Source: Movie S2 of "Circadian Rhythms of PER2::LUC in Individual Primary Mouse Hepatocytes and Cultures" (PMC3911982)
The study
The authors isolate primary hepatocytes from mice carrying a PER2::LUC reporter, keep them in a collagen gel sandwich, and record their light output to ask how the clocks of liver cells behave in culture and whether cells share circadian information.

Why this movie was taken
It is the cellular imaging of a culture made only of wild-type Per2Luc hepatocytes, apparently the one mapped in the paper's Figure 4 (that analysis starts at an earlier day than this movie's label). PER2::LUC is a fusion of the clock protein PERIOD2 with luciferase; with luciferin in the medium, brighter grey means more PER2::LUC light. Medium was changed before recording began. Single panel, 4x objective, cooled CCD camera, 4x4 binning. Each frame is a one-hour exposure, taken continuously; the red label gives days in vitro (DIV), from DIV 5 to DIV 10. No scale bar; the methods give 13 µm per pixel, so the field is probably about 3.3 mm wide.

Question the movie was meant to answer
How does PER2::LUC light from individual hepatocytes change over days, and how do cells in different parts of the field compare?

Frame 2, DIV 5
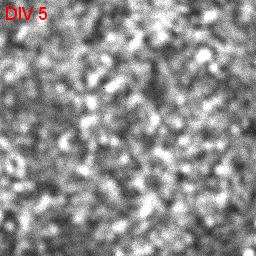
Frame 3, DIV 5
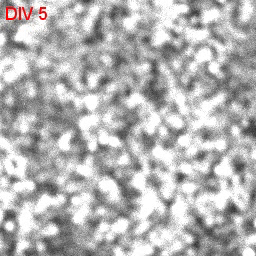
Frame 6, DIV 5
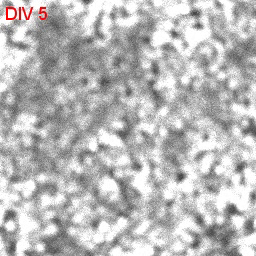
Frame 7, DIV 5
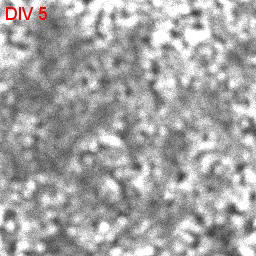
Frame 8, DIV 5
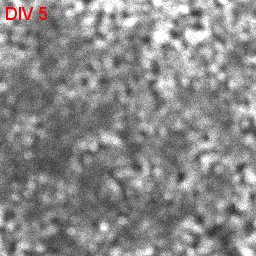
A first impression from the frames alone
A dimming front crosses the upper left-centre during the first peak, then its cells pause at an even grey plateau. Seen: between frames 2 and 4, bright hepatocyte patches here lose PER2::LUC while cells just below keep gaining. By frame 6 the dim zone has spread toward the middle. Behind the front the cells sit at a nearly uniform level, with little patch-to-patch contrast, and barely change from frame 6 to 7 while the rest of the field falls. The small dark gaps in the close-up stay in the same places in frames 3 to 8, so defocus or gel movement is unlikely to explain it. Known: luciferase needs luciferin, oxygen and ATP, and hepatocytes consume much oxygen. Inference: an ordinary early clock phase should keep falling and keep cell-to-cell contrast. A step followed by a flat plateau fits better with light capped by local oxygen or substrate supply, an acute spreading response to the medium change, or a mixture of early and late cells. The front did not recur in this form in later cycles.

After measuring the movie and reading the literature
A liver-cell patch dims early to even grey
Near the first peak of one recording, a patch of clock-reporter liver cells stopped brightening, its brightest cells fell to the level of their neighbours for several hours, and the original pattern later came back, which suggests a temporary limit on light rather than a clock event; whether the dimming truly travels is not established.

What is missing comes first: no oxygen, ATP or constitutive-reporter signal exists here, so the cause is untested, and the test of travel came out weak.

What is seen is one event in one culture. While most of the sheet still gained PER2::LUC light, a connected patch of about 0.9 mm2 in the upper left-centre dropped (5205 px at frame 3->4; largest opposite-sign patch 178 px). In that zone 9 of 13 bright spots fell sharply within an hour in frames 2-6, against 22 of 126 outside and 19 of 168 near the next peak. The zone then held at about 155 for four frames. No such patch appeared near the cycle-2 peak.

The striking feature is levelling. Grouped by frame-2 brightness, zone pixels of 113, 146, 169 and 206 all lay between 154 and 163 at frame 6, well below display clipping. The old pattern then returned in place: 10 of 12 early-dimming tiles regained correlation of at least 0.6 with frame 2, and the zone peaked in cycle 2 with the rest. Death or lasting movement is therefore unlikely. Levelling is not unique, however. Outside cells converge later, 13 of 24 other tiles lose texture around the peak, some of it through clipping, and 26 of 36 tiles lose it at the next trough.

The claimed spread is the weak part. Over nine transitions dimming time follows distance (78 patches, rho 0.75), but in the first four, before the ordinary decline takes over, 38 patches give rho 0.23, p 0.17. The late order may simply be clock decline reaching the lower field.

My best explanation, at about even odds, is a temporary limit on light production in this patch, most plausibly oxygen or energy. The Methods describe 1.25 million hepatocytes in a sealed dish under 2 mL, and hypoxia reversibly dims luciferase (PMC3723249). A toy model can dim and level a sheet, but only for some constants and only if brightness follows cell mass. Early clock phase remains possible at lower odds, although peak order hardly predicts the next cycle (rho 0.16). An acute medium response also remains open.

The paper does not report the event in its text or in the nine figures I viewed; Fig. 4C is wavelet-filtered, which would hide it. The other movie cannot test it. A constitutive luciferase with oxygen sensing, in sealed and vented dishes from the medium change onward, would decide.

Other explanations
1) Clock phase or a mix of early and late cells (0.15). For: smoothed peak falls at frames 2-3 in 65% of zone pixels against about 8% elsewhere; mixing early bright and late dim cells would also level quarters, and regression to the mean levels them somewhat. Against: peak order barely predicts cycle 2 (rho 0.16) or the trough (rho 0.06); several-hour plateau after a one-hour step. 2) Acute cell response to medium change, not necessarily travelling (0.15): would give a one-off event in cycle 1; no independent signal. 3) Self-propagating cellular switch (0.10): early patches show no significant distance order (38 patches, p 0.17). 4) Local focus, gel, fogging or scatter (0.07): dark gaps stay sharp and do not shift, but brief local scatter is not excluded. 5) Death wave (0.02): speed resembles ferroptosis waves (5.5 um/min, PMC11639682), but 10 of 12 early tiles recover and the zone cycles normally. 6) Display clipping (0.01): zone values about 150.

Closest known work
Nearest: PMC3723249 (opened, passages): acute hypoxia lowers luciferase light in cultured U87 cells, reversed by reoxygenation. Same: light can be oxygen-limited and recover. Different, and left as new: a one-off patch in a hepatocyte clock-reporter culture where bright cells fall to a common level near the first peak and the pattern later returns, with no imposed hypoxia. PMC11321643 and PMC11148168 (opened, passages): cells in ordinary culture can consume oxygen faster than it diffuses; hepatocytes included; no luciferase imaging of a patch in the passages read. PMC11639682 (opened, passages): ferroptosis trigger waves; lethal, whereas these cells recover. PMC5755584 (opened, passages): sealed dishes are usual in luciferase recording; no such patch in the passages read. PMC6180170 (abstract opening only): calcium waves in liver lobules.

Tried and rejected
Travelling front: downgraded. Plane fit R2 0.11, and the kink detector fires in both signs at similar rates; patch order not significant in transitions 2-5 at any of three thresholds. Texture loss as a specific sign: downgraded, 13 of 24 other tiles and 26 of 36 at the next trough. Sharp edges of the log-ratio map: 95th percentile 0.05 vs 0.04 per px in control, inconclusive. Recurrence: none. Phase order: rho 0.10 between dimming time and cycle-2 peak. Duplicate frames: none. My earlier statement that the ordered travel was shown is withdrawn.

